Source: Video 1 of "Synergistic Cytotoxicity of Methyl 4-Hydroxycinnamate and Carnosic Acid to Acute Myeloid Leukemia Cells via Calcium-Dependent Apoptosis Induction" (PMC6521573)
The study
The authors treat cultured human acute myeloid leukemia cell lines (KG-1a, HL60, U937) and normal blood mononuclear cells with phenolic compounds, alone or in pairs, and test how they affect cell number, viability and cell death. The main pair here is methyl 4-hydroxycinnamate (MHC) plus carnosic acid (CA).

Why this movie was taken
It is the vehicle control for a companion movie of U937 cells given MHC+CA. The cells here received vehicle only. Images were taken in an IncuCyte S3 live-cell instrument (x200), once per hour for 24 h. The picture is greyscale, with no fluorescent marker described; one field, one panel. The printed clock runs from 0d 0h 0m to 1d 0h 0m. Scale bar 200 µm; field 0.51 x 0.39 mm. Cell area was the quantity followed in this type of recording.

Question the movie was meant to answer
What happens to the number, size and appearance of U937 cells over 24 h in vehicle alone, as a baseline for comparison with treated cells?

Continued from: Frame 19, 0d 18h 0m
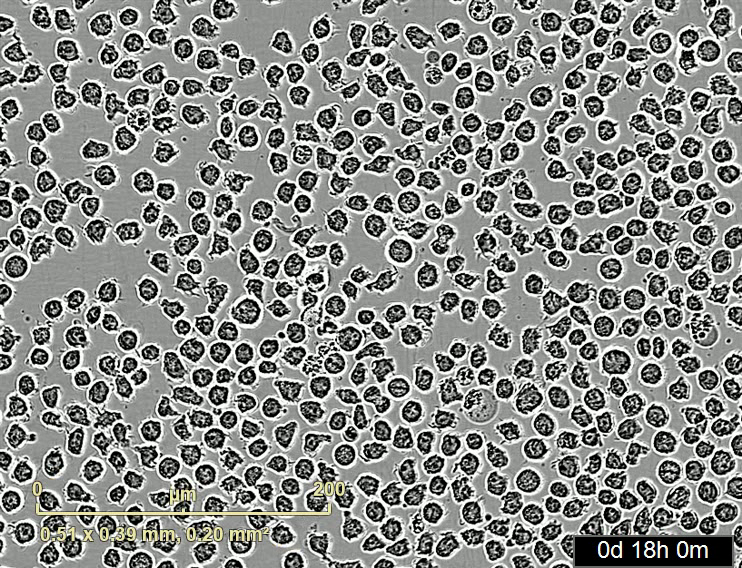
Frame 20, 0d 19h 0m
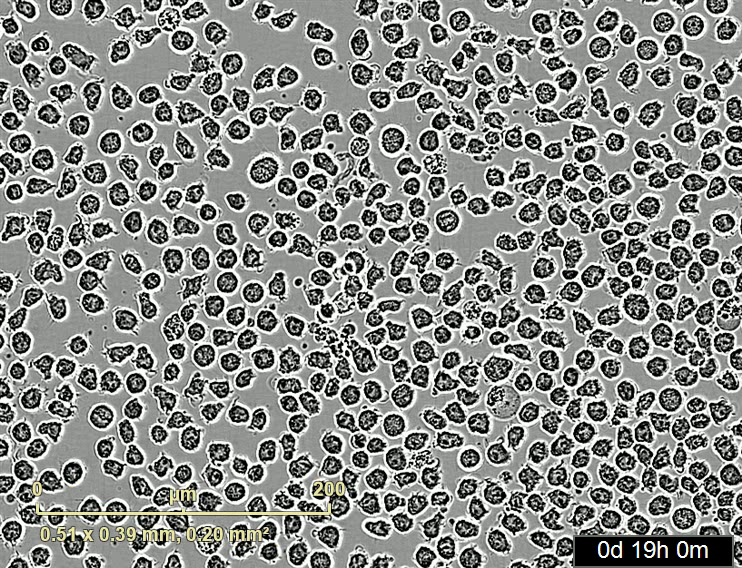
U937 cells are still being exchanged across the well floor, partly filling the left-hand opening, with no clear net change in number this hour. The large domed corpse has again not moved, and the second, smaller domed body has moved only about 7 µm, once the offset of the whole view (about 16 µm) is allowed for. Granular debris near the centre also stays in roughly the same area. Living neighbours change far more, so they are moving relative to these bodies, by crawling or by being carried; the living cells show no common direction that would mark them as one drifting layer.

Both domes keep their size, as expected after membrane failure. Dense fragments remain beside the central debris, but death shows no clear spread.

The 18 h metaphase candidate cannot be traced to daughters. A round cell about 24 µm wide left of centre may be polyploid or nearing mitosis. Most others keep their usual size and spiky, actin-supported margins.

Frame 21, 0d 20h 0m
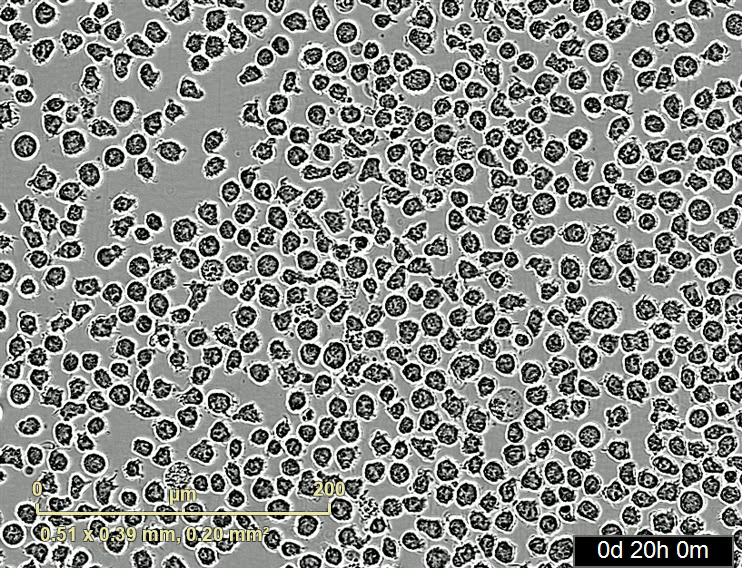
U937 cells keep relocating across the well floor: the domed dead body stays anchored and the view itself returns almost exactly this hour, yet most living neighbours are replaced. The turnover is therefore real movement, by crawling or by selective carrying of loose cells. A wide opening has formed in the upper left as the lower left has filled, and the number has risen only slightly, so growth by division remains hidden.

The corpse keeps its outline, but its coarse contents have changed arrangement within it, from a compact heap to coarse streaks. Its steady width shows that this is not renewed swelling; the contents may have settled, or been jostled by a neighbour.

An oval cell below centre carries a dark band between two clear zones and may be in mitosis, although its chromosomes are unlabelled. The 19 h giant left of centre cannot be traced. The central debris looks more dispersed, leaving pale remnants and small dense bodies among intact cells, but round vacuolated cells remain a small minority. Most others keep their usual size and spiky, actin-supported margins.

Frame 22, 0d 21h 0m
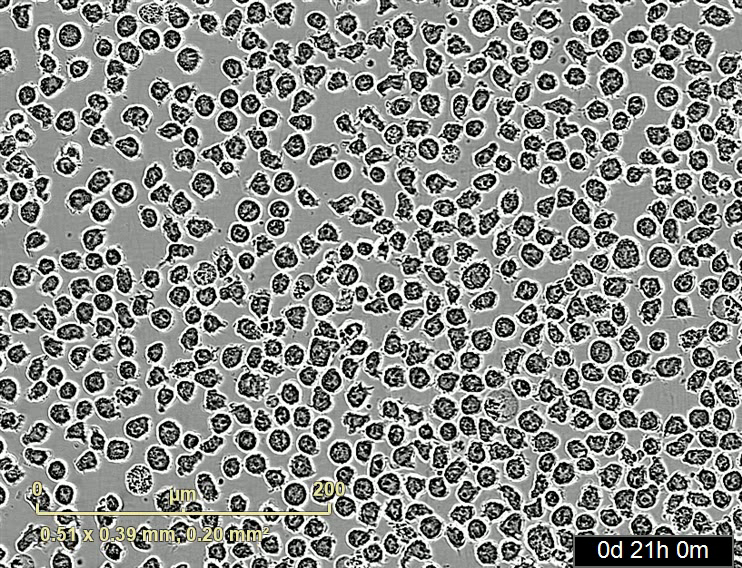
U937 cells again change places while the large domed body stays fixed to the plastic, which favours active crawling, although selective carrying of loosely held living cells remains possible. Its counterpart at the field's edge shifts only about 6 µm. A pale vacuolated body in the lower left probably moves farther, about 25 µm, so dead material is held to differing degrees. The upper-left opening partly fills and smaller gaps appear elsewhere; with number roughly level, growth stays hidden.

A round cell just above centre carries a dark band between two clear zones, a good metaphase candidate, but the 20 h candidate cannot be traced.

Beside it lies a small cell with coarse granules under a clear blister, suggesting membrane failure. It may be the granular body seen nearby at 20 h, now blistering, though it could have arrived that way. Dense fragments farther left suggest apoptosis. Such cells remain few, and most keep their usual size and spiky, actin-supported edges.

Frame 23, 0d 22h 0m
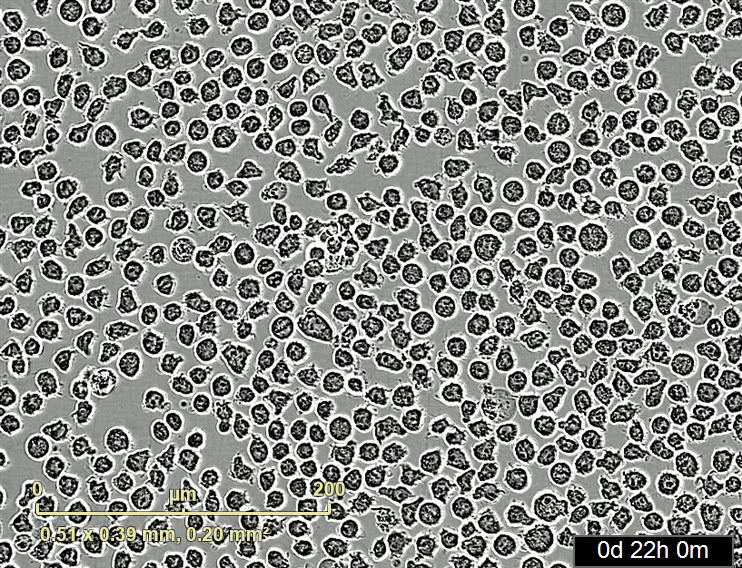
U937 cells keep relocating while the large domed dead body stays at its spot on the plastic. Its smaller counterpart moves inward from the edge by about 16 µm, and its clear dome turns from one side of the granules to the other. A loosely held corpse is probably being rolled, perhaps by neighbouring cells or local flow. The turn also shows how dome and granules can change places without leakage or renewed swelling.

A smooth, round cell left of centre carries an oblique dark band across its middle, a good metaphase candidate. The 21 h candidate cannot be traced.

A compact cluster of dense, bright-edged bodies now lies left of centre, probably apoptotic fragments and dying cells stuck together, but no parent was seen breaking up. A vacuolated clump on the left also looks degenerating.

A giant cell about 23 µm wide in the right half is now nearly circular. If it is the more angular giant nearby at 21 h, it may be rounding for mitosis. Total number looks level, and most cells keep their size and spiky, actin-supported margins.

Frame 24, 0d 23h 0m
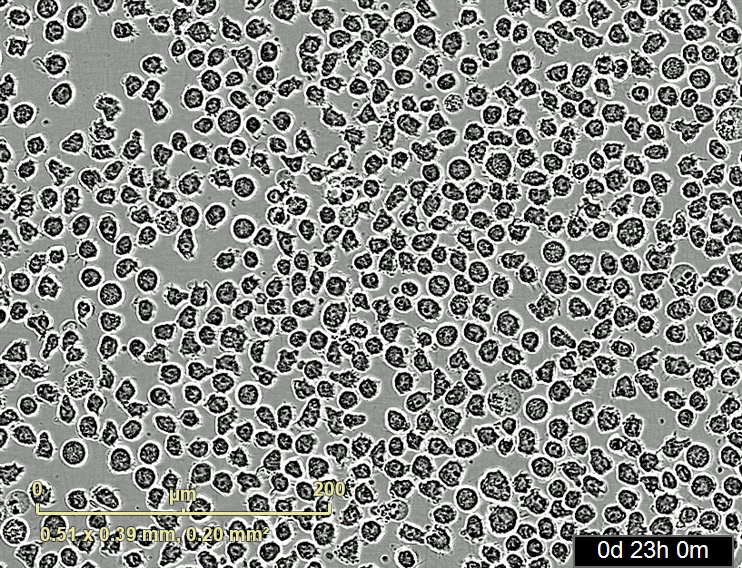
U937 cells are still relocating around anchored dead material: living neighbourhoods have been replaced, yet the large domed corpse has not moved on the plastic. Active crawling or selective carrying of loose cells therefore still explains the turnover. A wide opening has formed in the upper left while cells crowd elsewhere, leaving number roughly level and any growth by division hidden.

At the place of the 22 h metaphase candidate lie two small cells, side by side along the axis at right angles to the old plate and clearly smaller than the banded cell was. They are the best candidate daughters so far, though with an hour between frames, arrival of two small cells cannot be excluded.

The smaller domed body has moved about 20 µm, with its dome and dark contents rearranged again, consistent with rolling of a loose corpse. The compact fragment cluster is probably the looser group now about 35 µm away, suggesting that its pieces are separating. On the left, a coarsely vacuolated round cell may be the earlier degenerating clump, about 25 µm away.

A giant round cell lies 20–25 µm from the 22 h giant. If it is the same cell, it has not divided, so rounding for mitosis remains unproven. Most cells keep their usual size and spiky, actin-supported margins.

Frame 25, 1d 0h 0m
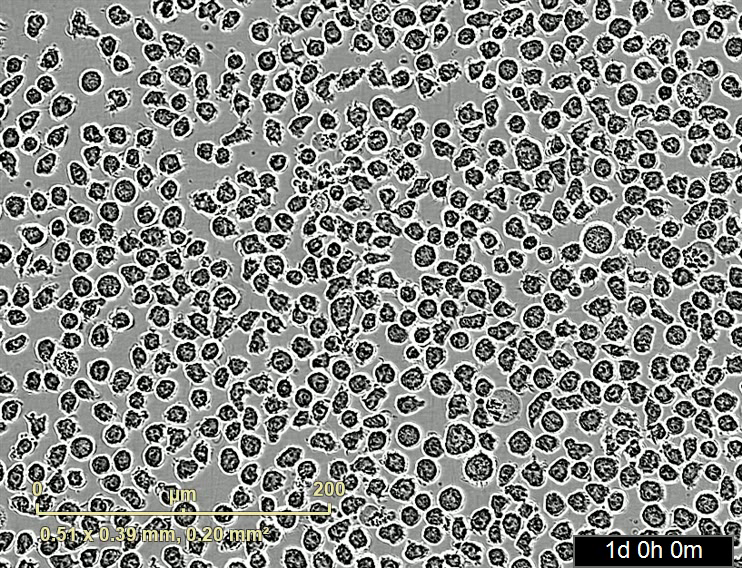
U937 cells end the vehicle day still relocating and mostly intact, with about 600 in view against roughly 180 at the start. That threefold rise exceeds what one day of division would supply, and about two-thirds of it came in the first seven hours, so influx must account for much of it. The slower climb since 8 h, by about a third, is of the size that division once in one to two days would give, but exchange across the field's edges means no doubling time can be drawn.

The large domed corpse is still at its 7 h spot, whereas the smaller one moves nearly 30 µm. A larger granular body from the edge and the vacuolated one on the left also move, all partly in the same direction, as weak flow over loosely held remains would produce.

The giant round cell right of centre, if the same one, has moved about 22 µm, back toward its 22 h position, and is smoother and bright-edged but undivided: mitotic rounding or a polyploid cell remain possible. A round cell beside the large corpse has a faint band, perhaps metaphase.

Dying cells and fragments remain a small minority, and most cells keep their usual size and spiky margins. Vehicle therefore produced no general swelling, shrinkage or wave of death, the baseline for judging MHC+CA.

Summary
U937 cells are monocyte-like leukemic blasts that grow loosely on plastic. Their actin cortex builds spikes and ruffles, and each cell normally enlarges, rounds and divides.

At 0 h roughly 180 cells were in view. Numbers reached about 310 by 3 h and 410 by 5 h, too fast for division, so cells were settling or being carried in. The rise stalled at about 450 between 6 and 9 h, then climbed slowly to about 600 at 24 h, while neighbourhoods turned over and gaps opened and closed. A blistered, dying cell at 6 h had become a single-domed corpse by 7 h and then stayed fixed to the plastic to within about a micrometre until 24 h, although the view itself shifted by up to 30 µm between hours. Living cells around it were replaced hourly without a detectable common direction, which favours crawling or selective carrying over drift of the whole layer. Some loose corpses did move, by up to 140 µm in an hour early on.

Possible metaphase cells appeared, notably at 15–18 h and 20–22 h. Cell pairs at 17 h and, more convincingly, 23 h lay where a banded cell had been an hour before, but no division was watched to completion. Fragment clusters and pale granular or blistered cells suggested low background apoptosis and late necrosis. Most cells stayed sharply bounded and spiky to 24 h.

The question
The movie answers the question partly. For appearance and size it gives a clear baseline: isolated cells keep a median width of about 13–14 µm at 0, 8, 16 and 24 h, spiky or wedge-shaped, with no general swelling, shrinkage or wave of death. Cells packed against neighbours are less well measured. Number rises threefold, but the early jump (0–5 h) and continual exchange across the field's edges prevent a growth rate from being drawn. The rise of about a third from 8 to 24 h would fit a doubling time near 40 h if exchange balanced out, which is unknown. The companion MHC+CA field also fills, from about 60 to more than 400 objects including fragments, while debris and damaged cells abound, so filling of a field is not by itself a sign of healthy growth. Probable dying cells stay a small minority in vehicle, although viability was not stained. One field cannot represent the whole well.

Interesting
1. Living cells changed neighbours every hour around a corpse that did not move for 17 h. U937 cells may be crawling, or flow may carry loose cells selectively. The relative movement is clear, its cause uncertain: the early transport of dead bodies points to some flow, the lack of a shared direction among living cells to crawling. Imaging every one to two minutes, with inert beads and an actin inhibitor, would separate these.

2. Giant cells 23–30 µm wide recurred (5, 8, 14, 19 and 22–24 h). They may be polyploid after failed division, or cells rounded for mitosis. Their presence is certain; their nature is a guess. A live DNA dye with single-cell tracking, or DNA-content cytometry, would test it.

3. The domed corpse probably formed when separate membrane blisters merged between 6 and 7 h, then kept a width of about 25 µm to 24 h, apparently without being engulfed by these monocyte-like neighbours. In other cells, apoptotic cells that are not cleared go on to lose membrane integrity (PMC5752838), so it may be a late-necrotic remnant that U937 cells clear poorly. Its persistence is clear; its mode of death is a guess. Propidium iodide and annexin V would establish its state; feeding labelled apoptotic cells to undifferentiated and differentiated U937 would test clearance.

